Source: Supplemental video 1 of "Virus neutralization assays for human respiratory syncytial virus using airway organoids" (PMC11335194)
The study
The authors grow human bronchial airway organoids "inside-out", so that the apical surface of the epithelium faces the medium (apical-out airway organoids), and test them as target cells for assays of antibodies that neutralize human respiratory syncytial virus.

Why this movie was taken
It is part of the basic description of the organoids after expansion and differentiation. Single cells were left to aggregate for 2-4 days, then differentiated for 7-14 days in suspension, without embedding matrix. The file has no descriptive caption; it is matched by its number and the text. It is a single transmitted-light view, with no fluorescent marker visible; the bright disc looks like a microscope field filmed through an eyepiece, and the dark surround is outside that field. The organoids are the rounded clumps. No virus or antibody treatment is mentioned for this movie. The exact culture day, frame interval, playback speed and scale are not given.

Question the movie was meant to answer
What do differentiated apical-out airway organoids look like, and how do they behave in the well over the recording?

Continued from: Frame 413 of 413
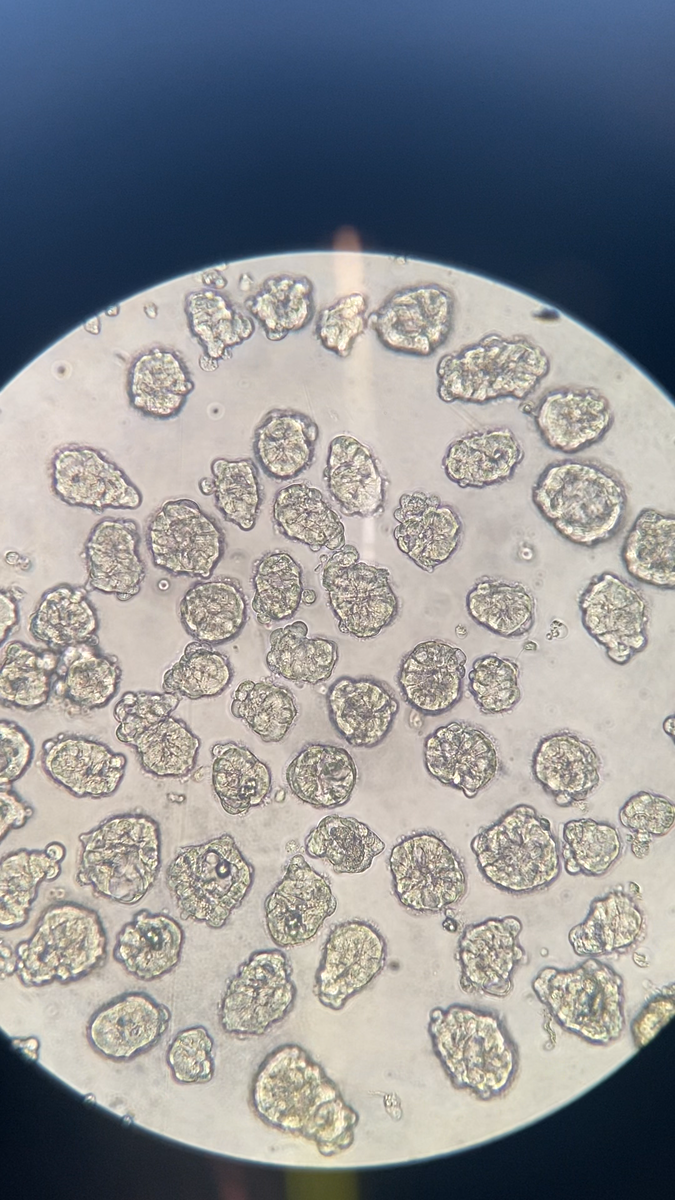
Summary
Each organoid is a ball of human bronchial epithelium that appears to carry its apical surface outward. Cilia on that surface, whose beating is not resolved here, would push on the medium. Because the ball is not anchored, uneven thrust would turn or carry it. At frame 1 the culture holds dozens of mostly compact organoids, several with columnar cells radiating to the rim. By frame 53 many are rotating. A large oval organoid near the lower right margin turns counterclockwise at a nearly constant 1.5 to 2 degrees per frame, passing one revolution before frame 249 and nearly completing two by frame 413, while neighbours turn clockwise. Others roll, exposing new faces, or travel; one has fully entered at the upper right by frame 197. Slower organoids are less regular: a pear-shaped one slows after frame 301, and a central one creeps counterclockwise, then turns back clockwise by frame 353. At the left, a pair stays joined by bright rounded cells from frame 1 to 413 while a third organoid overlaps them and leaves (frames 249 to 353) and a newcomer settles against them. No organoids clearly fuse or divide. Frame numbers are the only clock, so real speeds are unknown.

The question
The movie answers this partly. The differentiated organoids look like small, rounded or lobed epithelial balls with bumpy rims, often radial columnar cells and mostly no large lumen (frames 1, 105 and 249). They behave as separate bodies that rotate, roll and drift throughout (frames 53 to 413). Of 48 followed, roughly half turned by more than 45 degrees overall, about as many clockwise as counterclockwise; the rest turned little, or rolled in ways this view hides. Opposite turning of neighbours beside loose cells that lie still until an organoid reaches them argues against bulk flow or stage movement and favours local thrust, probably from outward-facing cilia. In similar bronchial organoids made without matrix, outer cilia were seen to beat and propel the organoids (PMC9089294). This movie does not show ciliary beating, prove apical-out polarity in every organoid, identify secretory cells, or test RSV infection or neutralization.

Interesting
1. Fast organoids keep their handedness for the whole recording (frames 1 to 413), while at least one slow organoid reverses (frames 249 to 405). Fast turners may carry a fixed, lopsided pattern of cilia; in slow ones thrust may be nearly balanced, so floor contact or a neighbour's flow decides. I am confident of the rotation in the organoids followed, moderately so of the cause. High-speed imaging with ciliary staining, tracking and dynein-deficient organoids would test it.

2. A few organoids hold a dark-rimmed, refractile inclusion. One at the lower left, lying in a clear, smooth-walled cavity that turns with the organoid, persists from frame 1 to 413. The cavity could be a small lumen with inward-facing apical membrane, holding trapped mucus or dead cells. If so, some target cells would be hidden from virus and antibody. I am sure it persists, unsure what it is. Confocal staining for acetylated tubulin, ZO-1, mucins and death markers would decide.

3. The pair at the left keeps nearly the same spacing while it travels, with bright rounded cells between its members (frames 1 to 413). Shed cells or mucus probably tether them, which could also restrict access to their surfaces. Confidence is moderate that they are linked, low on the material: one study of similar organoids saw much cell shedding but detected no goblet cells (PMC9089294), whereas another found a goblet-cell marker increased (PMC10220522). Viability dye, MUC5AC and MUC5B staining, and gentle mucolytic washing would separate these explanations.

